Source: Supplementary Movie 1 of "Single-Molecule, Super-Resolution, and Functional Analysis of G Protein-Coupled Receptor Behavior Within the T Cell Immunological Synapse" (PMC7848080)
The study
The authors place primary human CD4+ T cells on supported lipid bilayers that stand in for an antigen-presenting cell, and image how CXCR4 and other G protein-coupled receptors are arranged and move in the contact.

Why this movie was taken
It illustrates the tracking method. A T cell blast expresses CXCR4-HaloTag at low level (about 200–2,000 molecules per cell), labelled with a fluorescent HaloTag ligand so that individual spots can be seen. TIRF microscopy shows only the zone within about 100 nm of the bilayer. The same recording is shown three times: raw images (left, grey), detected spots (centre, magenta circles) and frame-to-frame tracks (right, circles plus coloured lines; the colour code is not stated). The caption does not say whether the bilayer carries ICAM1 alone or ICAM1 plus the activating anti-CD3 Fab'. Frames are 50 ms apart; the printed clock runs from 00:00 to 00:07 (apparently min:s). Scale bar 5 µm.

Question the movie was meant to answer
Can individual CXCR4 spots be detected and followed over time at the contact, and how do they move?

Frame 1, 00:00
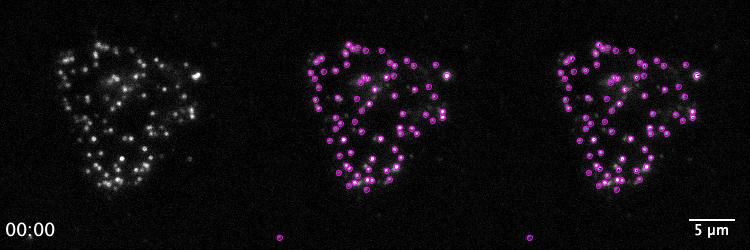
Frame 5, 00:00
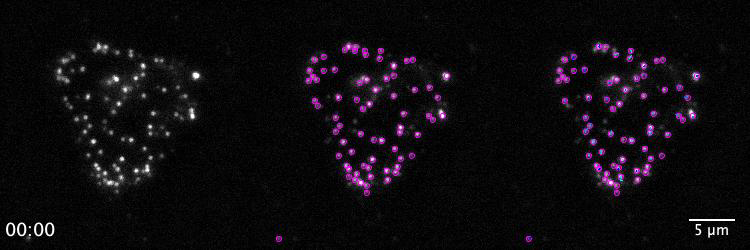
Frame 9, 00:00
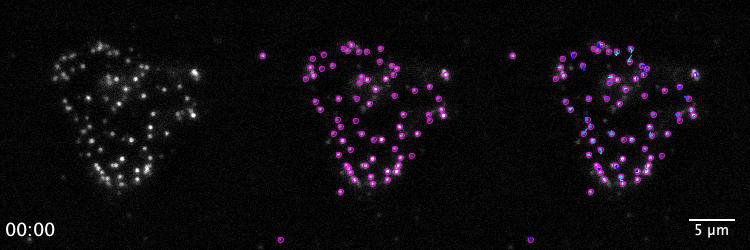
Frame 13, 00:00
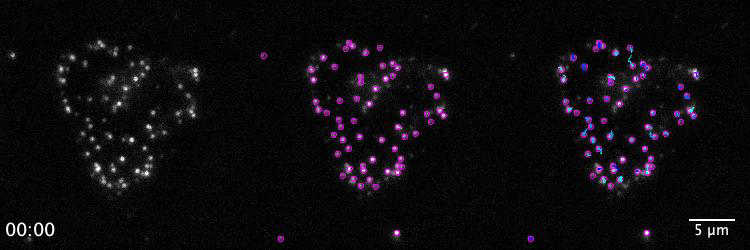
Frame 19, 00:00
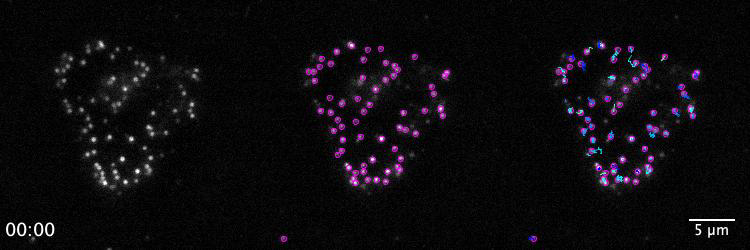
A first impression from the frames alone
A receptor classed as still may creep about 0.8 µm along one heading over 7 s. Seen in frames, read by eye from the close-ups: this receptor barely moves between neighbouring frames, but its marker advances almost monotonically toward the contact interior and down the chain, by about 0.8 µm between frames 1 and 144, or about 0.1 µm/s. The next chain member up appears to shift about 0.4 µm the same way between about frames 44 and 109. The bright lower-interior receptor and the lowest chain members hardly shift, so stage drift does not explain it. Inference: the receptor could be coupled to slowly flowing cortical actin, so that apparent anchoring over half a second is really slow transport. Established knowledge: retrograde actin flow in T cell contacts is commonly of this order. This would qualify the summary's statements that the longest-lived still receptors stay within 0.1 µm and that there is no inward flow: a small restrained group could flow while mobile receptors hide it. Caution: only one or two receptors show it clearly, and successive molecules could have been linked as one.

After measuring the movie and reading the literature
Some near-still CXCR4 receptors creep toward the centre
A chemokine receptor that looks almost parked on a T cell's contact surface glides about one micrometre toward the middle in seven seconds, and in two of four cells with the normal receptor (bilayer not stated, or activating) the near-still receptors as a group clearly drift inward more slowly; the cause was not tested.

The mechanism could not be tested: there is no actin channel, inhibitor movie or vesicle marker here. What can be measured is motion.

The first reader's observation holds. The upper-middle chain receptor is one unbroken spot in all 153 frames. It moves 1.0 µm almost straight toward the interior at 0.13 µm/s, and 14 of 14 half-second blocks go the same way. Its own diffusion would give this in about 1 of 2,000 simulations. Its neighbour moves 0.5 µm alongside. Two other spots stay within 0.14 µm, and one across the cell creeps the opposite way, also inward, so the stage did not drift. Injected spots moving at known speeds were recovered in 12 of 12 cases; static ones in 5 of 6.

Is it more than one receptor? In stretches of 1.5 s that look confined, 20 of 27 tracks in this cell drift inward, 0.034 ± 0.009 µm/s, with no tangential drift. The Video 2 10-minute activating cell is clearer, 42 of 49. The 30-minute cell is modest, 13 of 17. The Video 3 wild-type cell is not robust: the effect fades with stricter cut-offs, and its individually significant tracks are 1 inward, 3 outward. So the drift is firm in 2 of 4 wild-type cells, one of unstated bilayer. CXCR3 shows none. The single ICAM1 cell shows none overall, but has nine tracks and drifts inward in its second half; whether activation matters is open.

Evidence against the wider reading: 16 of 22 slow tracks cannot individually be told from slow diffusion, and this movie's second half alone is not significant. The focal spot also meets my confined criterion in only 1 of 5 windows, so 'classed as still' is not shown; the authors' software may have called it normal or active.

The likely biology is that some restrained receptors ride a slow inward flow. Speed fits T cell actin flow of 85-95 nm/s, and the paper shows actin dependence of CXCR4 distribution. A moving membrane ridge or a vesicle remains possible.

The paper already reports inward active transport (Fig. 2I, Fig. 9). Figs 3B, 4F and 7D give only class proportions. The radial drift of subdiffusing tracks is not plotted in what I saw, and confinement with slow drift is known for surface-bound virus particles. Verdict: a real creep, a modest extension of a reported process. Re-plotting Fig. 2I for subdiffusing tracks over the authors' full set of cells, with and without latrunculin, would decide.

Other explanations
(1) Stage drift: excluded, about 1%; static spots and opposite headings. (2) Several molecules wrongly joined: under 3% for the focal spot; unbroken kymograph, no gaps. (3) Slow Brownian motion: under 2% for the focal spot, but most single slow tracks cannot be told from it (16 of 22 not significant); the population claim rests only on mean direction. (4) Membrane or contact topography moving, since the chain borders a dark zone: about 20%; the spot cloud does not shrink, but no IRM channel is available for this movie, so untested locally. (5) Vesicle under the membrane: about 10%; the paper allows vesicles for confined central receptors; untested. (6) The paper's own 'active' class at low speed: about 60% for the focal spot, since 4 of its 5 windows are not confined by my criterion; this is compatible with actin transport and makes the focal case ordinary.

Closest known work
Nearest: PMC7848080 (source, opened): same receptor, same direction, similar speed, for tracks called active. Left as new: a weaker inward drift of tracks that look confined over 1.5 s, firm in 2 of 4 wild-type cells. PMC2518865 (passages opened): names 'confinement with a slow drift' as a mode for surface-bound virus particles, and ties its separate directed mode to actin flow; same type of motion, different cargo and cell. PMC5778112 (passages opened): T cell actin flow of 85-95 nm/s in the Jurkat lamellipodium; actin, not receptors. PMC9315926 (passages opened): CXCR4 tracking in Jurkat cells sorted into mobile and immobile (about 17% immobile at rest, 30% with CXCL12); the passages seen report no directional analysis. PMC2912367, PMC4956410, PMC12936205: search abstracts only; microcluster and actin flow at synapses.

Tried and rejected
Rejected by test: stage drift; mislinking; pure Brownian motion for the focal spot; shrinkage of the spot cloud; choice of centre (1 µm shifts give 0.033-0.036); dependence on the focal pair; whole-cell translation; measurement bias (injected spots). Dropped claims: that activation is required (one ICAM1 cell with 9 tracks, whose second half drifts inward); any ranking of mutants or receptors (one cell each, 1-2 confined tracks for truncated, ubiquitin-deficient and GPR183); that the focal spot is a 'still' track throughout (1 of 5 windows). The ICAM1 cell's raw tangential drift, 0.059 ± 0.012, falls to 0.013 ± 0.012 once translation is removed.

